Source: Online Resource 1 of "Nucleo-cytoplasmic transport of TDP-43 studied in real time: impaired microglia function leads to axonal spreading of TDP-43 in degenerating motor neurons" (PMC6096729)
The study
The authors express fluorescently tagged human TDP-43, a protein found in deposits in ALS and frontotemporal lobar degeneration, in spinal motor neurons of living zebrafish larvae (3-5 days post-fertilisation). They follow where the protein is in single cells, with and without a UV-laser injury, and with and without microglia.

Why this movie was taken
It belongs to the basic description of the protein in a neuron that has not been injured (label: "No UV injury"). One motor neuron cell body is filmed. Green is eGFP fused to wild-type human TDP-43; magenta is mTagBFP, which marks the cytoplasm; both are driven by the mnx1 promoter. White outlines in the first frame mark the cell body and the nucleus. Single panel, taken on a confocal microscope with a fast 8 kHz resonance scanner, one image every 50 s; the printed clock runs from 00:00 to 212:30 (min:s). Scale bar 1 µm.

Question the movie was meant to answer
How is tagged TDP-43 distributed within the cell body of an uninjured motor neuron, and does that distribution stay the same or change over time?

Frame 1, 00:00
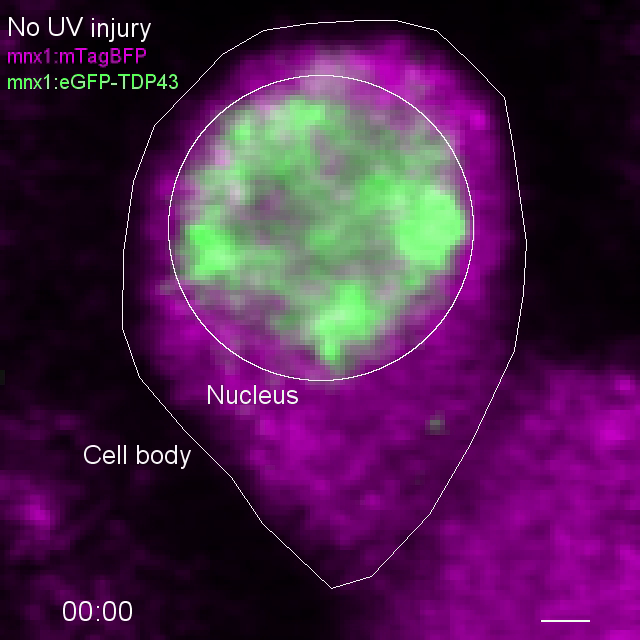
This spinal motor neuron is keeping almost all of its tagged human TDP-43 in the nucleus, the normal location for this RNA-binding protein. From other work, TDP-43 binds UG-rich transcripts and controls their splicing and stability. Importins carry it in through its nuclear localisation signal, some of it shuttles out, and its RNA-binding and low-complexity C-terminal domains let it gather into reversible condensates. In ALS it is typically lost from the nucleus and deposited in the cytoplasm, so this uninjured cell gives the baseline.

Here eGFP-TDP-43 fills a nucleus about 6 µm wide, while mTagBFP marks the surrounding cytoplasm, which tapers at one end, perhaps toward the axon. Within the nucleus the protein is far from uniform: three large concentrations, roughly 1 µm or more across, lie near the nuclear edge, joined by a weaker mesh with depleted pockets. The pockets could be nucleoli or dense chromatin, and the concentrations could be RNA-rich nuclear bodies, but no marker identifies either. Because the protein is expressed from a transgene, abundance may favour clustering. One faint speck in the cytoplasm may be a small TDP-43 granule.

The film will test whether these concentrations are fixed or keep exchanging and rearranging, and whether protein leaves the nucleus.

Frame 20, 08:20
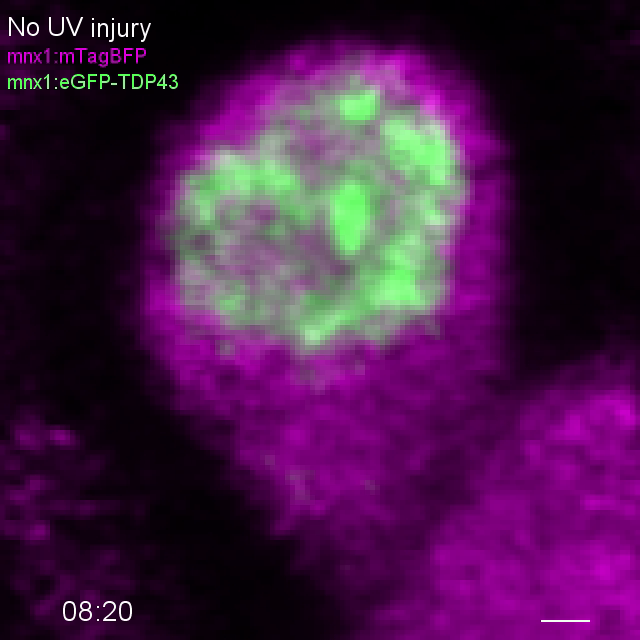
The neuron is turning its nucleus counterclockwise, and its TDP-43 bodies travel with it. From 05:00 to 08:20 the rim bodies advance roughly 35 degrees together, near 10 degrees per minute, while the tapered cytoplasm keeps its orientation. The largest concentration still stands at the rim at 03:20. It then probably swings along the rim to the pole opposite the taper by 05:00, and sinks about 1.2 µm inward to become the compact central body at 08:20. The rim bodies do not share that inward move, so the nucleus is probably also tilting, or this body moves relative to its surroundings. Much of the rearrangement is therefore transport of persisting bodies rather than molecular turnover, although they change shape on the way and no single fusion or fission can be followed.

The nucleus also changes outline, gaining a notch on one side by 05:00-05:50 that is deeper at 08:20, as if the envelope were folding.

The cytoplasm gains no substantial TDP-43. The speck noted at the start is gone by 00:50, and faint ones appear elsewhere later. They could be mobile granules, a dilute pool flickering at the detection limit, or partly detector noise, but not a stable deposit.

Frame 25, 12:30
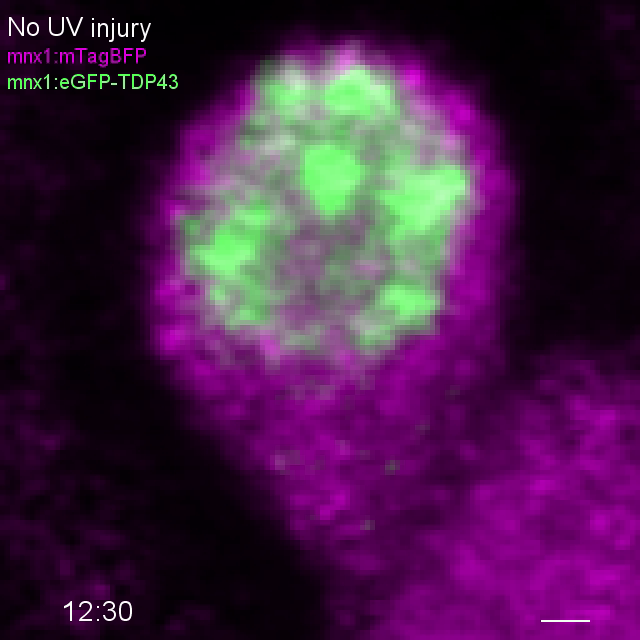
The neuron goes on turning its nucleus within a cell body that keeps its orientation. From 08:20 to 12:30 the TDP-43 bodies at the rim move counterclockwise together, each advancing about 40-45 degrees and keeping its order, while the tapered cytoplasm and the neighbouring cell do not turn. In migrating mouse granule neurons, kinesin-1 generates nuclear rotation, and losing the envelope linker nesprin-2 reduces it [PMC11310688]; motors of this kind are probably at work here, though nothing labels them.

The bodies persist for minutes, riding on a shared nuclear scaffold. Individual bodies still change shape: the central one becomes broader and rounder, and it abuts a rim body around 10:50-11:40 but is separate again by 12:30, so contact did not lead to lasting fusion. The envelope notch also shallows. TDP-43 remains nuclear, with only faint, inconsistent cytoplasmic specks.

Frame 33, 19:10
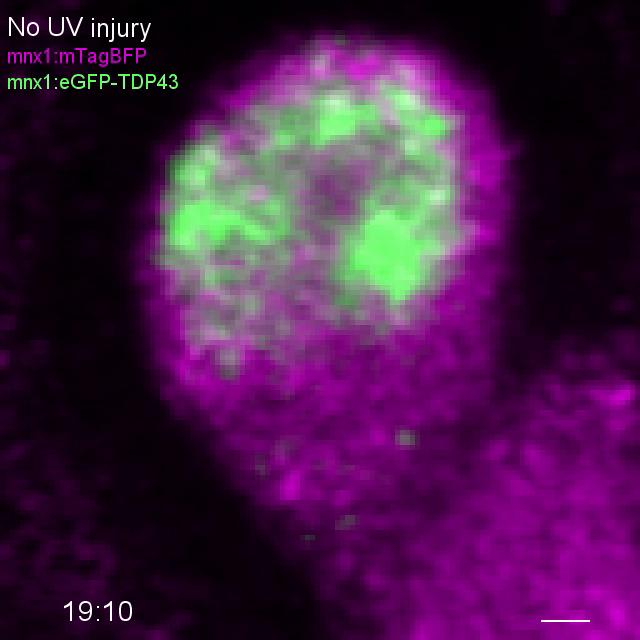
The neuron's nucleus now seems to rock rather than spin one way. A slight further counterclockwise move at 13:20 gives way to clockwise motion from 15:00: the central TDP-43 body swings outward and down one side, while material at the opposite rim shifts the other way by 19:10. Reversal would suit opposing dynein and kinesin pulls, though nuclear tilt could contribute.

On the way, the central body meets its rim neighbour (15:50), and by 16:40 they form one mass. At 19:10 it remains a single body about 1.5-1.8 µm across, so this contact outlasts the earlier one. That is compatible with liquid-like coalescence, but the rim body may instead have left the optical section, and the outline stays irregular.

The depleted pocket also shifts with the scaffold, and a weaker TDP-43 mesh extends toward the tapered cytoplasm. Cytoplasmic specks remain faint and inconsistent, so there is still no sign of nuclear loss.

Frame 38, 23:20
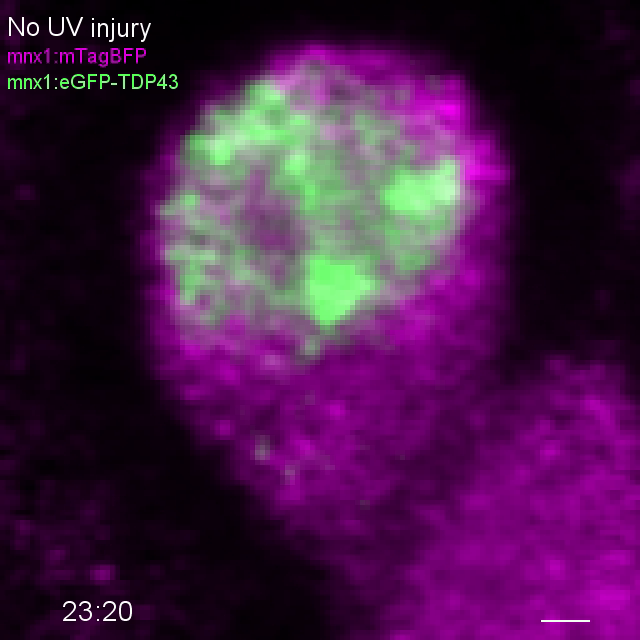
The neuron goes on turning its nucleus clockwise, in bursts. From 19:10 to 20:50 the large TDP-43 body barely moves while weaker patches on the opposite side shift back and forth. Between 21:40 and 23:20 the large body, its rim neighbour and the opposite rim patches all advance about 35-50 degrees in the same sense, while the tapered cytoplasm stays put. That is faster than the earlier counterclockwise turn. Such starts and stops would fit motor teams gaining and losing grip on the envelope, though this is a guess.

The merged body has stayed single for more than six minutes, which strengthens the case for lasting coalescence, but it looks smaller and more angular by 23:20. Meanwhile, patches further along the rim give way to one compact body by 21:40. Both changes could reflect exchange and condensation of TDP-43, or tilt through the optical section; a depleted pocket also disappears as another becomes prominent elsewhere.

TDP-43 remains nuclear, and no cytoplasmic speck persists.

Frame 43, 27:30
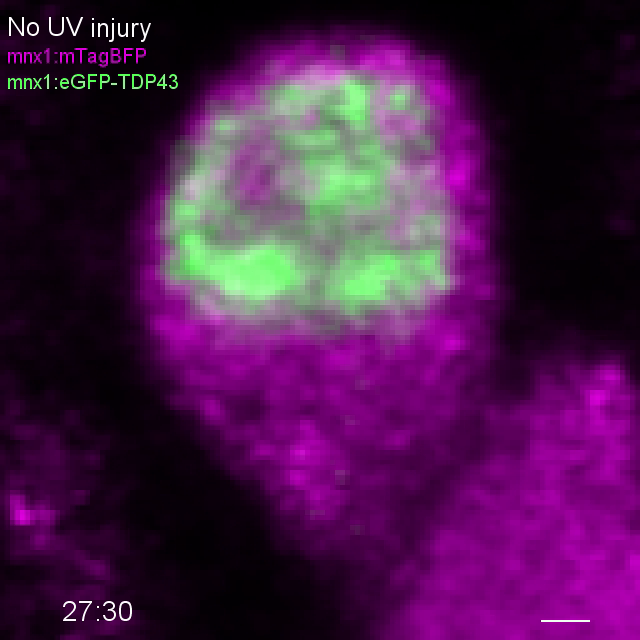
The neuron keeps turning its nucleus clockwise, slowly. Between 23:20 and 26:40 the large TDP-43 body and its rim neighbour advance about 20 degrees while the tapered cytoplasm keeps its orientation; at 27:30 both appear roughly another 35 degrees on. That last step is suspect: neighbouring cells brighten abruptly in the same interval without shifting sideways, so the optical plane probably changed, and the jump cannot be credited to motors. The two bodies stay about 80 degrees apart throughout, so these are probably the same two carried on one scaffold, which argues against repeated dissolving and reforming.

TDP-43 also reorganises within that frame. From 25:00 to 26:40 a strand links the large body to the nuclear interior between depleted pockets. By 27:30 that link is lost, the body is stretched along the rim to about 2.5 µm, and the nucleus looks flattened on the side facing the tapered cytoplasm. All three changes come in the same step, so a new section through the nucleus may explain them as well as TDP-43 flow or nuclear deformation.

Cytoplasmic specks still come and go, without nuclear loss.

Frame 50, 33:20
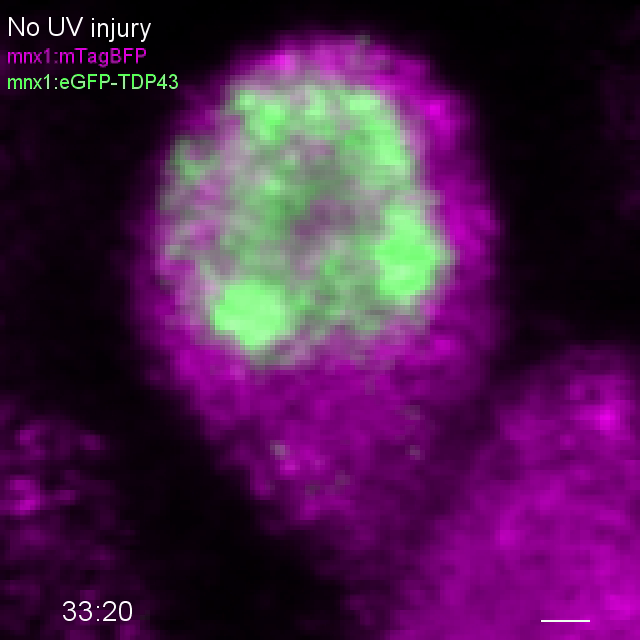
The neuron's nucleus stops its clockwise run, and its TDP-43 gathers into two separate compact bodies. By 29:10 the body on the side facing the neighbouring cell has moved counterclockwise along the rim, then largely holds its place. The other body barely turns. Their separation widens from about 80 to 100 degrees, so rigid rotation alone cannot explain this; nuclear deformation, tilt or unequal movement must contribute.

A TDP-43 band along the rim joins the bodies around 29:10-30:50, then thins. By 33:20 the body that was stretched to 2.5 µm is rounded and about 1.6 µm wide, while the patchier one has become compact. Rounding after stretching suits a deformable, liquid-like condensate, although the loss of the band could also reflect tilt through the optical section.

The formerly flat nuclear side bulges back toward the tapered cytoplasm as another side flattens, so the envelope remains pliable. Cytoplasmic specks still do not persist, and TDP-43 stays nuclear.

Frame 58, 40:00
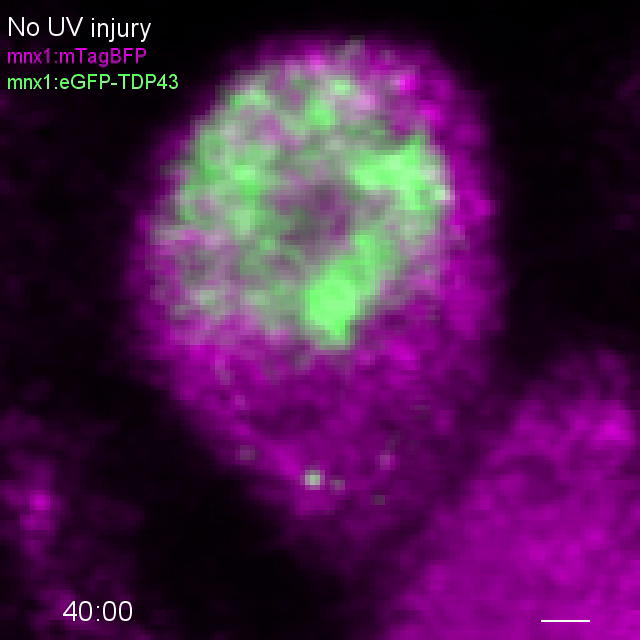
The neuron's nucleus is rocking again, now with a net counterclockwise turn. Both large TDP-43 bodies advance about 25-30 degrees by 36:40, swing back about 20 degrees by 37:30, then move forward again, with about 25 degrees of that between 39:10 and 40:00. They stay roughly 90-100 degrees apart while the tapered cytoplasm keeps its orientation, so rigid rotation explains this interval better than the last. Reversals within a minute would suit competing motor pulls on the envelope.

The bodies remain deformable. The one facing the tapered cytoplasm stretches to about 2.5 µm at 35:50 and is compact again by 37:30, repeating its earlier rounding. The other is compact at 36:40 but lobed and irregular by 39:10-40:00, so rounding is not its stable end state, unless tilt has changed the section.

A central TDP-43-poor pocket persists near the rotation axis. It could be a nucleolus, a compartment TDP-43 is largely excluded from in other cells. At 40:00 one cytoplasmic speck is brighter than earlier ones, but it has appeared in only a single frame; TDP-43 stays overwhelmingly nuclear.

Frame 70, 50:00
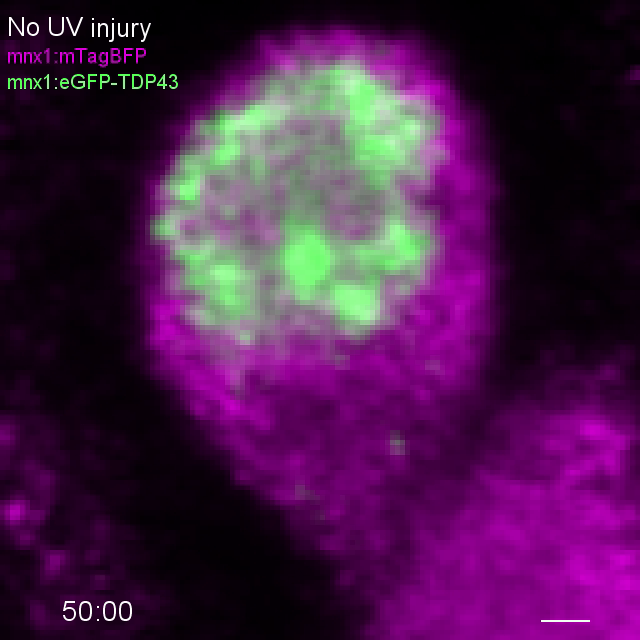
The neuron's nucleus reshapes strongly while still rocking. Between 41:40 and 45:00 it seems to push a lobe about 2 µm toward the tapered cytoplasm, leaving a notch beside the large TDP-43 body; the lobe shortens by 46:40 and the outline is rounded again at 50:00. The lobe carries only diffuse TDP-43, stays joined to the nucleus and retracts, so it looks more like a pulled, elastic envelope than protein escaping, though no envelope marker confirms this. Cytoskeletal pulling is a plausible cause.

The large body swings about 30 degrees counterclockwise until 45:00, then back clockwise. It stays compact, about 1.5 µm wide, through 48:20, so it withstands the deformation. At 49:10 it draws out into an elongated mass, and at 50:00 two smaller bodies, about 1.3 µm apart, occupy that stretch. Splitting is the direct reading, though tilt bringing a rim body into the section could look similar. The other large body spreads into a patchy rim band.

The bright cytoplasmic speck at 40:00 is gone by 41:40, and TDP-43 remains nuclear.

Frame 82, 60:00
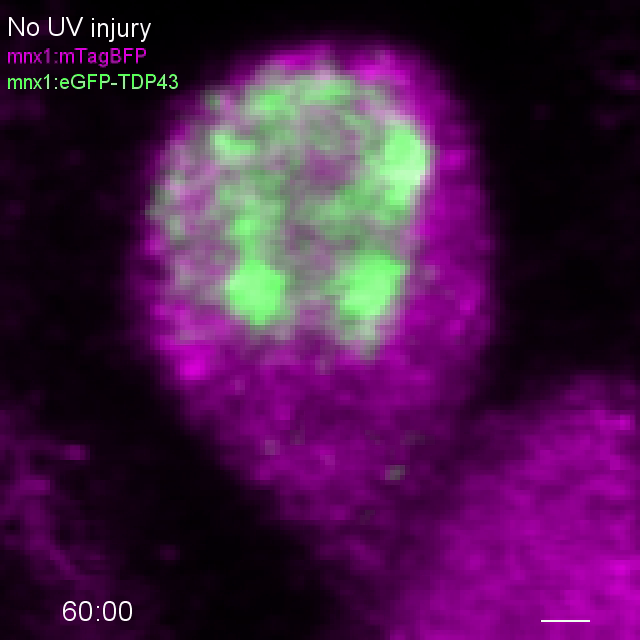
The neuron's nuclear TDP-43 coarsens from many bodies into a few larger ones. At 53:20 four bodies line the side facing the tapered cytoplasm. At 54:10 three of them are in contact as one band, and by 55:00 that band has parted, leaving two masses roughly where neighbouring pairs had been, one of them L-shaped. Pairwise coalescence of liquid-like condensates would produce this, although tilt through the optical section could contribute. Contact alone is not enough: the two bodies seen at 50:00 touch at 51:40 and again at 54:10, yet probably end up in different masses. The new pair then stays about 2.3 µm apart until 60:00, and its L-shaped member becomes compact by 58:20, consistent with relaxation.

The nucleus flattens along one flank by 55:00, then turns clockwise after 56:40. The third large body, on the rim away from the taper, advances about 35 degrees but the pair only 10-20, so deformation, tilt or independent movement adds to rotation. Much of the opposite half now carries weaker, diffuse TDP-43, perhaps because the bodies recruited it.

Specks flicker in the tapered cytoplasm without accumulating.

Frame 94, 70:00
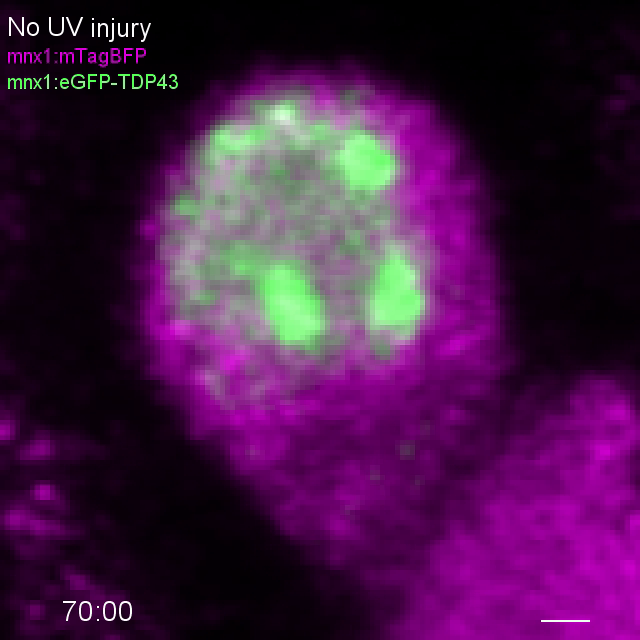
The neuron's nuclear TDP-43 has stopped coarsening for now. Three large bodies persist for the whole ten minutes, and the two facing the tapered cytoplasm stay about 2.1-2.5 µm apart without merging. At 63:20 a weaker TDP-43 strand runs from the neighbouring body along the rim to one of the pair, but it is not sustained, and the two remain separate. In other nuclei, the chromatin network slows condensate coalescence by holding droplets apart; similar tethering is a plausible brake here.

The nucleus keeps rocking beneath them: all three bodies move counterclockwise by 61:40, partly reverse, with the clearest clockwise swing between 65:00 and 66:40, then return counterclockwise by 70:00. Their spacing along the rim varies, so deformation or tilt still contributes.

One of the pair stretches to over 2 µm at 65:00 and shortens to about 1.7 µm by 70:00, again behaving as deformable material. Cytoplasmic specks remain transient, with no nuclear loss.

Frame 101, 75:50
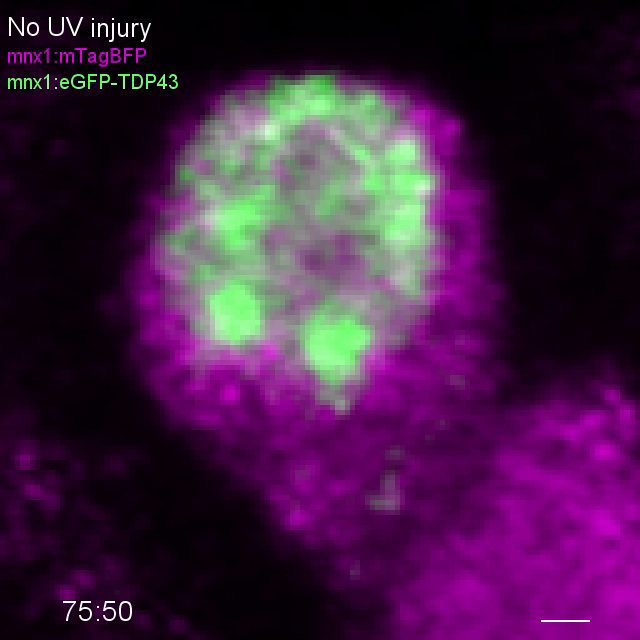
The neuron turns its nucleus clockwise again, carrying its TDP-43 bodies with it. By 75:50 the two bodies facing the tapered cytoplasm have advanced about 35-40 degrees. The third has moved about 20 degrees while spreading from a compact body into a patchy rim band about 3 µm long, so turning alone cannot explain its change; loosening of the condensate or tilt is needed.

At 72:30 TDP-43 bridges most of the gap within the pair, but by 74:10 the two bodies are distinct again, and they end about 2.2 µm apart. Brief contact without fusion fits the tethering suggested earlier. One is elongated at 74:10 and compact by 75:50, consistent with relaxation. The indented flank of the nucleus also rounds out.

Faint specks repeatedly appear in the taper, with a brighter patch at 75:50, but not obviously in the neighbouring cell. That makes mobile TDP-43 granules somewhat likelier than the detector noise I considered earlier, though none can be tracked and the nucleus shows no clear loss.

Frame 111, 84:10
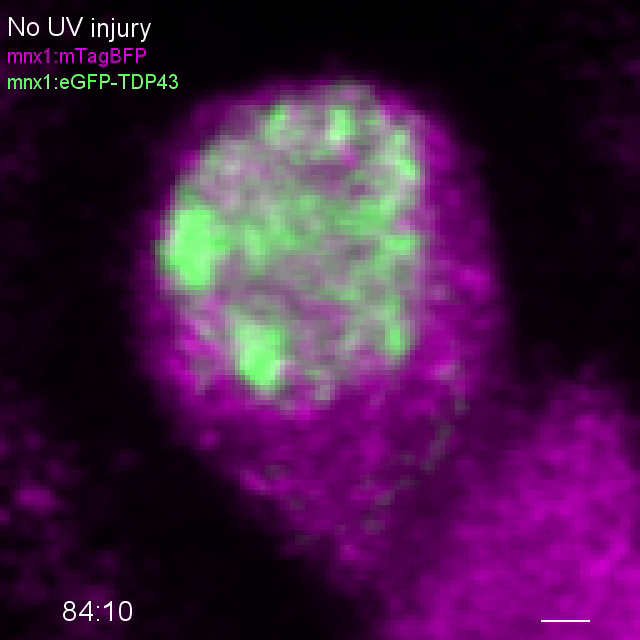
The neuron is turning its nucleus clockwise again, in two steps with a reversal between them. The large TDP-43 bodies advance until about 80:00, slip back by 81:40, then move on, most quickly between 82:30 and 84:10. Over the interval, the leading body gains about 50 degrees but its partner only about 30, and their spacing widens to about 2.6 µm. Rotation is therefore not rigid; deformation, tilt or loose tethering must contribute.

The leading body stretches to about 2.2 µm at 80:00 and is compact again by 81:40, still behaving as deformable material. The third body thickens in the rim band at 80:00, then breaks into small patches as that flank flattens.

In the taper, faint TDP-43 specks recur along the side nearest the neighbouring cell, forming a curved row by 82:30-84:10. This recurring location weakens the noise reading and would suit granules along a cytoskeletal track or organelle, though autofluorescence or an overlying process remains possible. TDP-43 stays overwhelmingly nuclear.

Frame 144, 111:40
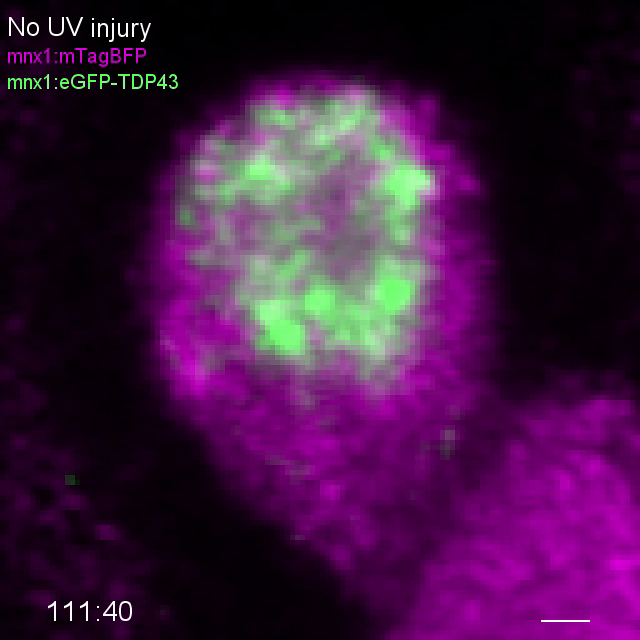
The neuron rolls its nucleus as well as turning it, carrying one large TDP-43 body right across the nuclear interior. The leading body climbs the rim facing away from the neighbour (85:00), touches a second patch near the pole opposite the taper (86:40), then crosses the interior by 89:10 and reaches the rim near the neighbouring cell by 94:10. It moves about 3 µm in the first four minutes and remains visible throughout, so this is one persisting body, not a new one condensing. Spin about a single axis through the section cannot take a rim body through the middle. A roll out of that plane is the simplest explanation, although movement relative to chromatin remains possible. Meanwhile another rim body appears on the side it left and fades into patches, and the one facing the taper shrinks almost in place.

The travelling body elongates along the rim by 102:30, then moves on clockwise, with the largest step between 107:30 and 111:40, when several bodies cluster on the taper side. Splitting and merging within that cluster cannot be told apart.

Cytoplasmic specks fluctuate, most plentiful near 92:30 and 108:20, and still favour the taper's edge beside the neighbour. One lies outside the cell, so some are noise. TDP-43 stays overwhelmingly nuclear.

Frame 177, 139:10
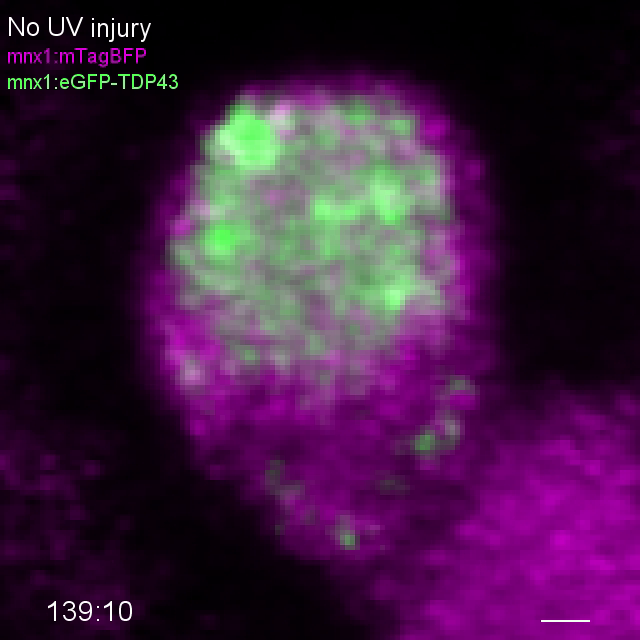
The neuron keeps rolling its nucleus and now shows one dominant TDP-43 body. This body, about 1.3 µm wide, can be followed out of the cluster facing the taper and is probably the one that crossed the nucleus earlier. From 115:50 it moves about 105 degrees clockwise along the rim, slipping back at 125:50 and covering its largest step, about 40 degrees, after 134:10. A second body reverses with it at 125:50, which suits rotation of a shared scaffold.

The body is irregular at 125:50, compact by 130:00, and bulges from the nuclear margin at 134:10 without detaching, so it is not visibly escaping. The other large bodies shrink into a finer, more even mesh, and the depleted pocket becomes indistinct. Dissolution or ripening toward the surviving body could do this, but nuclear tilt remains a strong alternative.

Cytoplasmic specks recur along both edges of the taper, partly as curved strings, at 120:50 and 139:10. The edge beside the neighbour now carries several times more signal than in the first half hour, while the neighbour itself shows none, so noise is not enough. The specks may be TDP-43 granules near organelles, or autofluorescent lysosomes; TDP-43 remains overwhelmingly nuclear.

